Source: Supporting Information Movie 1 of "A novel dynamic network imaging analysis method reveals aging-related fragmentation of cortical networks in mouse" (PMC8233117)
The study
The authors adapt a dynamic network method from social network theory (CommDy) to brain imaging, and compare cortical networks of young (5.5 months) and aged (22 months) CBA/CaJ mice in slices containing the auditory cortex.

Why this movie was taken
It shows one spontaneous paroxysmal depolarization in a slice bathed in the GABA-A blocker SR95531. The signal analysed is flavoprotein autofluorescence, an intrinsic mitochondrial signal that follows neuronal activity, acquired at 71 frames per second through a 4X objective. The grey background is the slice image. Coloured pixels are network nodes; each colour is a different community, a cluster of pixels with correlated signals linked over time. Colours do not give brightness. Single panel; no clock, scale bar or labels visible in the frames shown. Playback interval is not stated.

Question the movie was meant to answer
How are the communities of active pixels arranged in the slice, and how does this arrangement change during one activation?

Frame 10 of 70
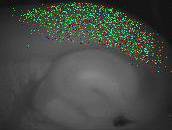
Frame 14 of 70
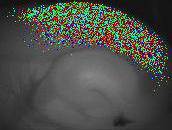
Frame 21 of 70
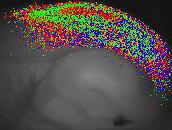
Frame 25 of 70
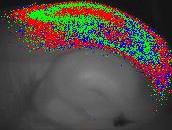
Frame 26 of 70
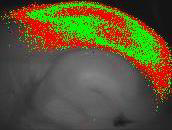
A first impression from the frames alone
One cortical site is marked three times: early inward streak, deep community patch, then second-community middle zone. In the frames, nodes first reach inward from the superficial cortex along a streak in the middle stretch (frames 6-8). A community gathers in a deep patch in much the same place around frame 14. From frame 26 to about 45 the second community holds a zone there inside densely recruited cortex, with the first community on both sides. The notes treated the deep patch as a short-lived fluctuation and did not link these three observations. The repeated location suggests a fixed local feature, perhaps an early-recruited column-like group with strong recurrent excitation, or an area border within auditory cortex, which gives this tissue its own metabolic phase throughout the event. That cause is a guess. Overlap was judged by eye, and the streak is seen through compression that blocks and blurs sparse nodes.

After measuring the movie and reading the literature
Repeated marks at one site probably reflect signal strength
In one young slice, a patch of cortex gains network nodes early and later stands out as its own colour group, but it is also where nodes last longest and where the raw signal looks strongest, so the repeat may reflect signal strength and not separate timing.

When inhibition is blocked, a slice of auditory cortex fires in one large event. The first reader saw one place marked three times: an early inward streak of nodes, a deep patch at frame 14, and a second-community zone at frames 26-45. A hot spot or area border with its own metabolic phase was suggested.

In this single event, two of the three marks hold. Early node density at mid-depth peaks where the later zone lies (0.180 against 0.044 elsewhere, best of 40 shifts). The zone is strong from frame 26 to 45 (red 0.72-0.93) and is one limb of a hook whose other limb runs superficially. The frame-14 patch is no more than an 8-pixel block shuffle can give (p=0.25), is off-centre, and is lost by frame 16. The reader also left out that the zone's colour fills the rim and both ends of active cortex.

The two marks need not be independent. Each step is a correlation over 50 camera frames kept above 0.7, so strongly responding pixels should enter first and leave last. Onset and offset are opposed (rho -0.66), and node lifetime alone picks out the hook with AUC 0.94. In Figure 1A, of what looks like the same slice, the raw response is strongest in a superficial band and deep patch, matched by eye.

Nor does separate colour require separate timing. Red is common in the shortest- and longest-lived pixels and rare between, even with the rim excluded (0.80, 0.19, 0.08, 0.36, 0.72). Simulated pixels sharing one waveform and differing only in signal-to-noise often split this way, and in one window drew a hook with a matching rim. Giving the hook its own lag sent the rim mostly to the other community, unlike the movie.

Several results go against me. Across settings the one-waveform match was modest, and the rim less red than in the movie; lagged models placed the hook better, though its shape was supplied. Long-lived pixels outside the hook are red in only 0.30. That lifetime means amplitude is inferred, and raw traces are unavailable. The authors themselves read communities as differences in time course.

The aged slice has an early streak elsewhere but no stable zone (0 of 1). The paper already reports upper- and lower-layer red networks. What remains is a caution for this event: community colour may track response strength.

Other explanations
(a) The zone has its own waveform or phase, alone or on top of amplitude (about 25%). For: leads or lags of 2-4 frames separate the hook more reliably (0.81-1.0) with better map rho (0.26-0.51), although the hook shape was supplied by hand. The authors also favour real heterogeneity in time courses. Against: the rim then mostly joins the other community (0.04-0.32), unlike the movie (0.77); amplitude is a simpler source.
(b) Column or area border (about 5-10%). Against: two laminar limbs, not a full-depth column; no markers. For: the deep limb occupies only a limited stretch.
(c) True initiation site (about 10%, may coexist). Against: superficial pixels over a wide stretch start as early, and a 704 ms window confounds onset with SNR. For: it is among the earliest.
(d) Chance or compression for the streak and late zone (under 5%): rank 1 of 40, stable for 20 frames. For the frame-14 patch, chance or smooth background is now the preferred reading (block null p=0.25).

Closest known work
Nearest: PMC8233117 (source; opened): same event; reports the upper- and lower-layer red networks and plots raw response bands. Left as new: the alignment of early nodes with the lower-layer network, the shared colour of rim and hook, and the U-shaped dependence on node lifetime, all in one event.
PMC11753644 (opened, passages): modularity with a configuration model restricts detection of core-periphery and nested structure; theory, no imaging.
PMC5590721 (opened, passages): measurement noise and hyperparameters give spurious dynamic-connectivity differences in simulated fMRI; between people, not pixels.
PMC8186908 (opened, passages): same laboratory, flavoprotein imaging of auditory slices with gabazine; no community zones.
PMC5540956, PMC4370580 (not opened; search openings only): thresholding and modularity; laminar seizure focus in vitro.

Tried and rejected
Frame-14 patch as a third mark: passed pixel permutation, failed the block null. Zone as a column: it is a hook with two laminar limbs. First node appearance as first activity: the 704 ms window prevents this. Lag placed in the hook as positive control: hook separates, rim mostly does not follow. One good-looking simulation was repeated over SNR scales and seeds and weakened. Random SNR map: rho 0.02, as expected. Numerical registration to Fig. 1A: impossible, figures are not in the sandbox.

